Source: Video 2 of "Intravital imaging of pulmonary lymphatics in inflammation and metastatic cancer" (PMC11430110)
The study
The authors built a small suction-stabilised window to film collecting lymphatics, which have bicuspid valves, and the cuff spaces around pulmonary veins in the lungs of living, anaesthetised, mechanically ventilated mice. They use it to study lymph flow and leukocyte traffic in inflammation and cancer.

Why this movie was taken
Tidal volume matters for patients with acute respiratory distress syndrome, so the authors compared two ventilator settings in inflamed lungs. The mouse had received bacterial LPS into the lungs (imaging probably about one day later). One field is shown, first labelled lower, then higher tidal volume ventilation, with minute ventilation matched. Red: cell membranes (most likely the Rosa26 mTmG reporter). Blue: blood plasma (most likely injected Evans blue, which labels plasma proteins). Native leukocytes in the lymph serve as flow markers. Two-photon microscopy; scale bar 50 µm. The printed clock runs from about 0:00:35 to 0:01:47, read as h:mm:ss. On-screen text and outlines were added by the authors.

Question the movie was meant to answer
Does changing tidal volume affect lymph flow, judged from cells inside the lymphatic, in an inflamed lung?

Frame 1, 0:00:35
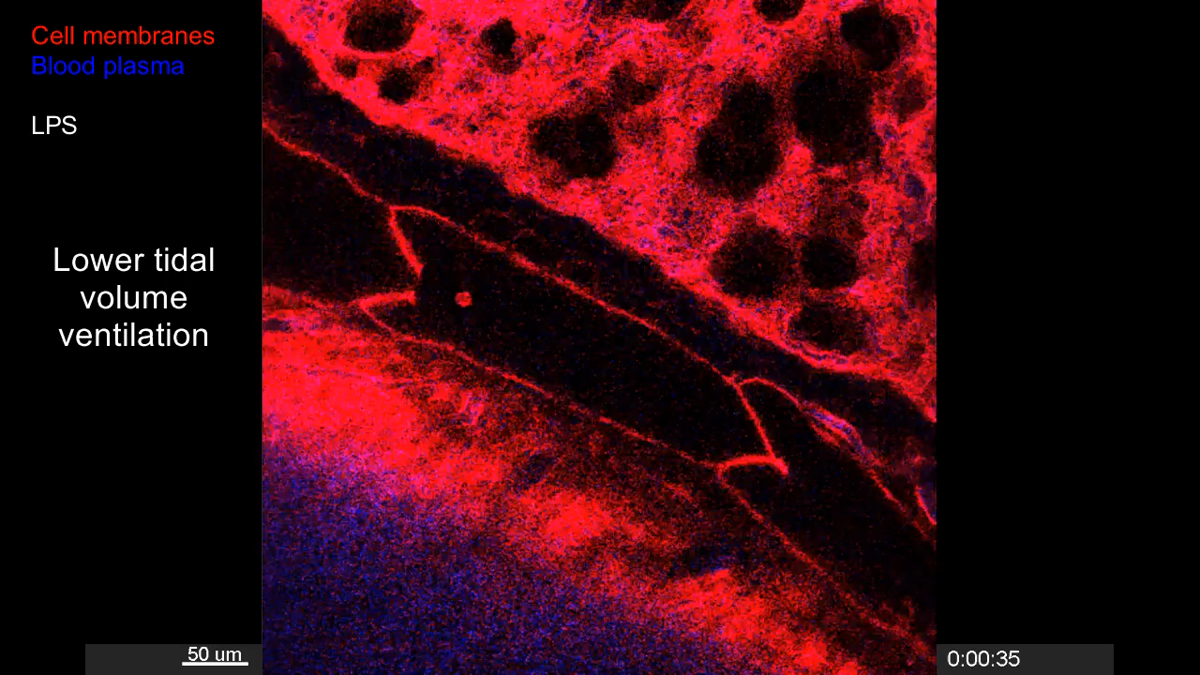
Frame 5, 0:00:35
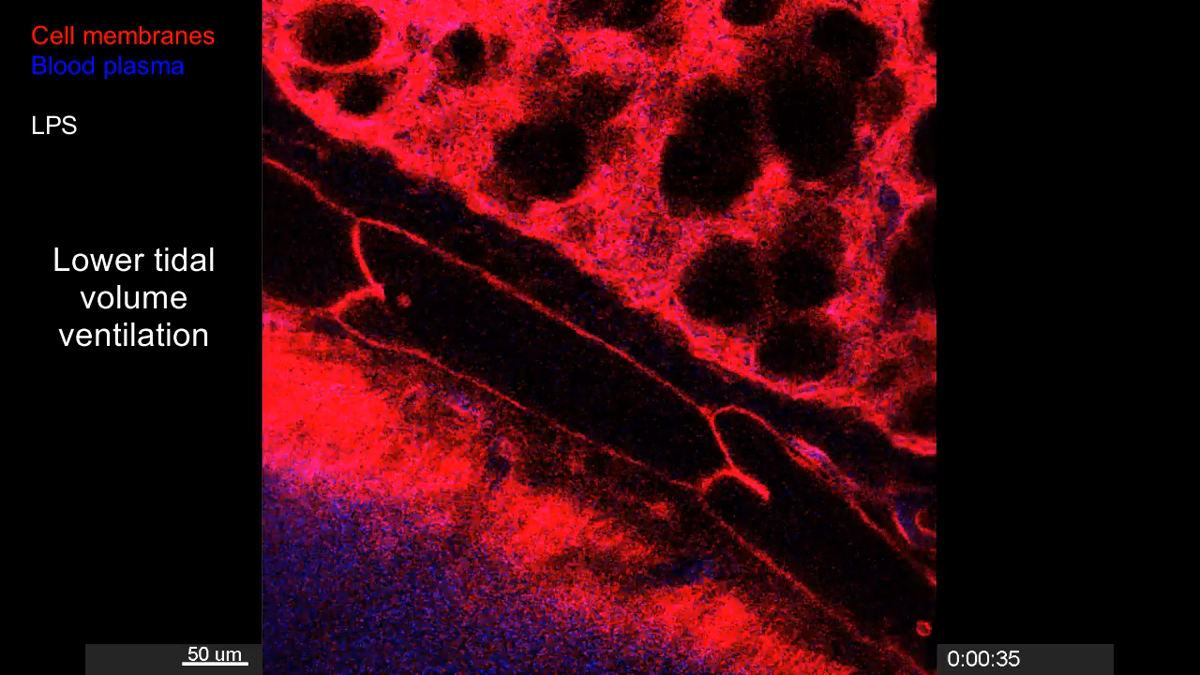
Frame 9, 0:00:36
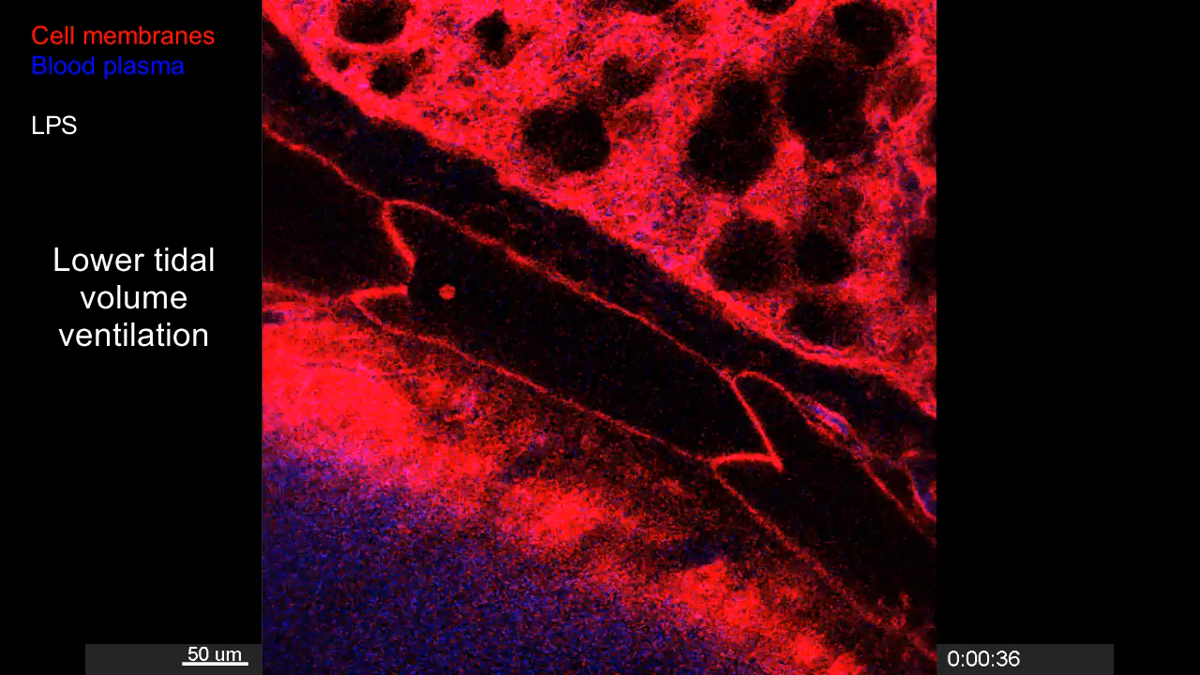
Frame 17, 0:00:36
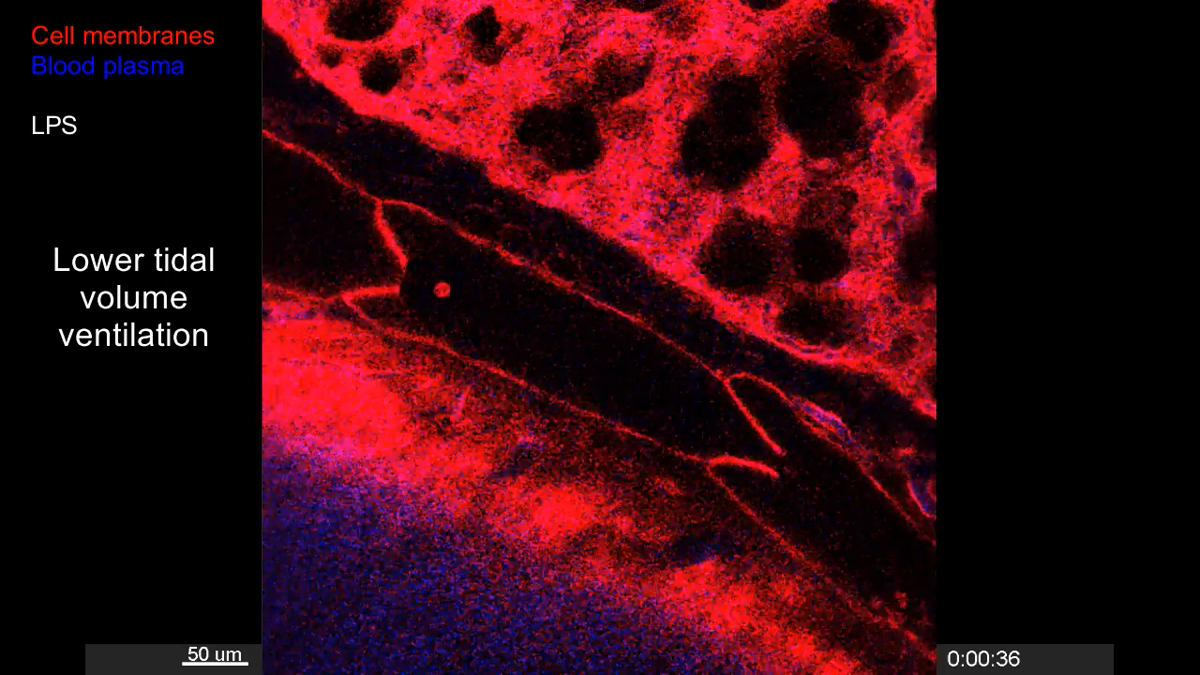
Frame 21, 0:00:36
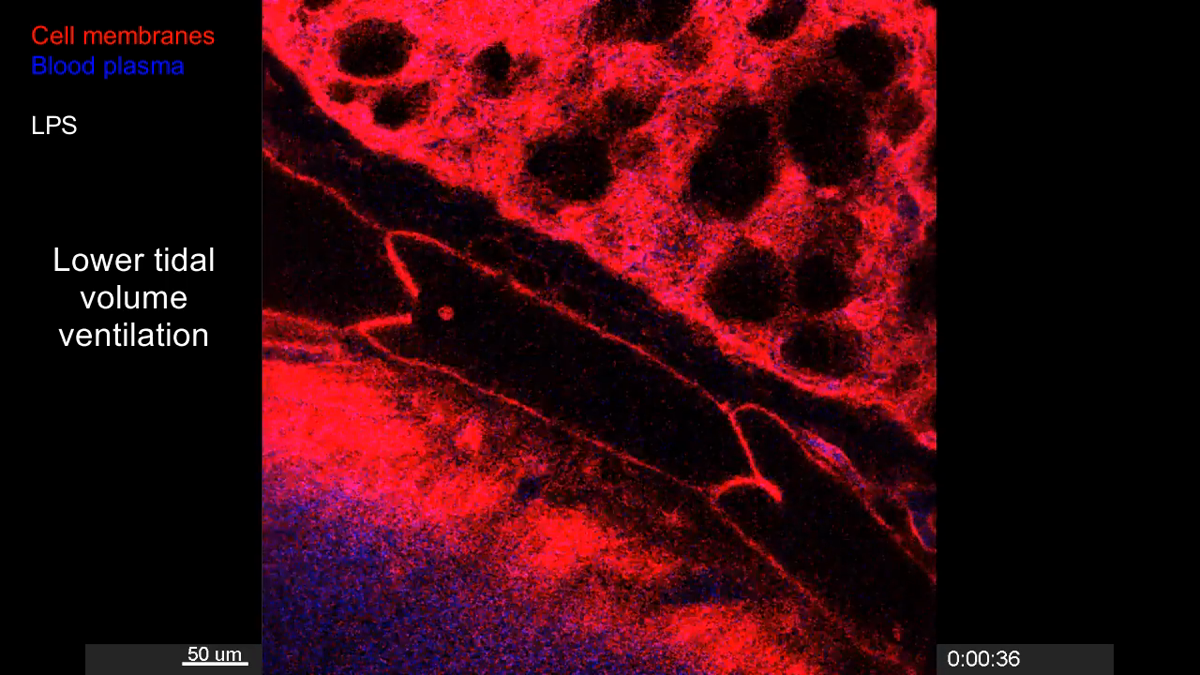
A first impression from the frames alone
Forward transport per breath rises about tenfold for a roughly twofold rise in cyclic stretch, suggesting a threshold. Seen: leukocytes drift at about 7-9 µm/s at lower tidal volume and mostly 30-60 µm/s at higher. Valve-to-valve distance cycles by about 5% and about 10%, while breaths fall to about 82 per minute, less than half as many as before. Calculation: this is about 3 µm of net advance per breath at most before, against roughly 20-45 µm after. Stretch multiplied by breathing rate stays roughly equal, yet net cell speed rises several-fold. Inference: flow in this segment does not follow total cyclic strain. A threshold, such as the pressure needed to open the downstream valve, or a longer deflation time for filling, could turn sloshing into net pumping. If so, small inflamed-lung breaths may sit below the pumping threshold. Rivals are a changed upstream lymph load, unrecorded time at the cut, and cells sampled from a different part of the flow profile.

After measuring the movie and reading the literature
Large breaths move lymph disproportionately further per breath
In one inflamed mouse lung, large ventilator breaths carried cells about 28-41 µm each along a lymph vessel, while the only cell that could be followed through the same segment during small breaths advanced about 2-5 µm each, although the vessel was stretched only about 1.6 times more; this is one switch in one animal and does not show a threshold.

What cannot be tested comes first. The movie has two settings, one switch, no reversal, one animal and no control lung; tidal volume and rate changed together. A pumping threshold cannot be shown, nor any special role of inflammation.

Lung lymphatics are thought to be pumped by breathing, with valves making flow one-way. I fixed coordinates to the two valves of the segment, so lung movement drops out.

Large breaths are well measured. Six of six tracks run at 38-57 µm/s, track-free correlation gives 36.6, 71 and 111 µm after one, two and three breaths, and an independent pairing of cells peaks at 36 µm per breath. Small breaths are thinly measured: one cell crosses, at 4.7 then 12.9 µm/s, 2.6 then 4.6 µm per breath; two others give 2.3 and 9.1 µm/s. Breathing is 82/min against 179/min, or 235/min if aliased. Segment stretch rises only about 1.6-fold. The reader's roughly tenfold gain per breath is therefore supported, on one low cell, and the stretch ratio was slightly overstated.

Position in the vessel does not easily explain this: high-setting cells in the same near-valve zone and lateral band still advance 36 µm per breath. Depth is untested.

At large breaths the advance comes mainly as the lung starts to recoil, about 30-36 µm in one sampling step, with about 12 µm of slip back in early inflation; hand tracks were too sparse to confirm the step. Net advance resembles the 33-40 µm axial stroke. At small breaths the cell rocks by several µm and keeps little. The downstream valve is pointed more often (70 vs 31% of frames), but a direct gap test was uninformative. Poor one-way conversion of small fast strokes is the likeliest cause, but inferred.

The join is suspect: no cells between the valves at frame 897, two far inside at 905, and a 0.4-cycle jump of the heart-like rhythm. Missing time would let upstream load change; about five times more detections appear afterwards.

The paper plots faster cells (Fig 2I) but no per-breath or strain analysis, though its means imply about fourfold per breath for 1.5-fold volume. The movie's rates do not match that figure. The valve wall alone moves at 122 and 262 µm/s in laboratory coordinates, close to the plotted means, so those may include tissue motion; this is inference. A thoracic duct review cites increments proportional to tidal volume. Pearse 2005, the nearest direct test, was unreadable here.

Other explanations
1. Rate, not amplitude: longer expiration allows filling or valve closure. Rate fell 2.2- to 2.9-fold as stretch rose; not separable. 0.25, may act with the best explanation.

2. Greater upstream lymph load. For: detections per frame rise from 0.30 to 1.5; Fig 2D-H shows flow continuing during ventilator pause in LPS lungs, so flow need not be breath-driven. Against: first window after the join is already 45 µm per breath, which fails if time is missing. 0.2 as main cause.

3. Cut with missing time. For: no cell between the valves at frame 897, two far inside at 905; full excursion at once; heart-like rhythm jumps about 0.4 cycle. Against: continuous clock, and breathing already changing just before the join. 0.6 that time is missing. It weakens 'immediate' and strengthens rival 2, not the within-setting speeds.

4. Different part of the flow profile or slow zone beside the valve. For: the low cell starts by the valve, dims and speeds up, so it changes depth. Against, tested: high cells restricted to the same near-valve zone and same lateral band still advance 36 µm per breath (excess 11.7 over background 2.3); mid-segment also 36. Depth is not testable in 2D. 0.1 as main cause.

5. Tissue motion mistaken for flow: excluded for net values, which are in vessel coordinates.

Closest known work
Nearest opened: PMC11430110 (source) and PMC11837973 (published version, passages): same movie, same direction. Left as new: vessel-frame advance per breath set against measured segment stretch, and its early-recoil timing. PMC12828174 (opened, passages): thoracic duct review; cites Riemenschneider & Shields 1981, lymph flow apparently in increments proportional to tidal volume; different vessel, proportional rather than steeper. PMC7763507 (opened, passages): respiration-driven extrinsic pumping; no amplitude threshold in the passages read. Pearse et al. 2005 (sheep lung, tidal volume and frequency versus lymph flow): cited by the source, not found in open PMC, not read; may already hold the answer. PMC5608746, PMC6650476, PMC11141778: search openings only; actively contracting vessels.

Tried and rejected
Rolling-shutter phase to settle the breathing alias: too noisy. Lumen connectivity as an open-valve test: misses nearly open valves. Kymograph correlation at the low setting: no usable peak, r about 0.23 with inconsistent lags. Clock calibration on media-1: about 109-111/min (aliased) vs nominal 125, suggestive only. My first reading that large breaths show almost no slip back: withdrawn after a check, which finds about -12 µm during inflation. Hand tracks restricted to unambiguous frames did not reproduce the single-step ratchet. Tissue motion as the cause: rejected by vessel-frame measurement.

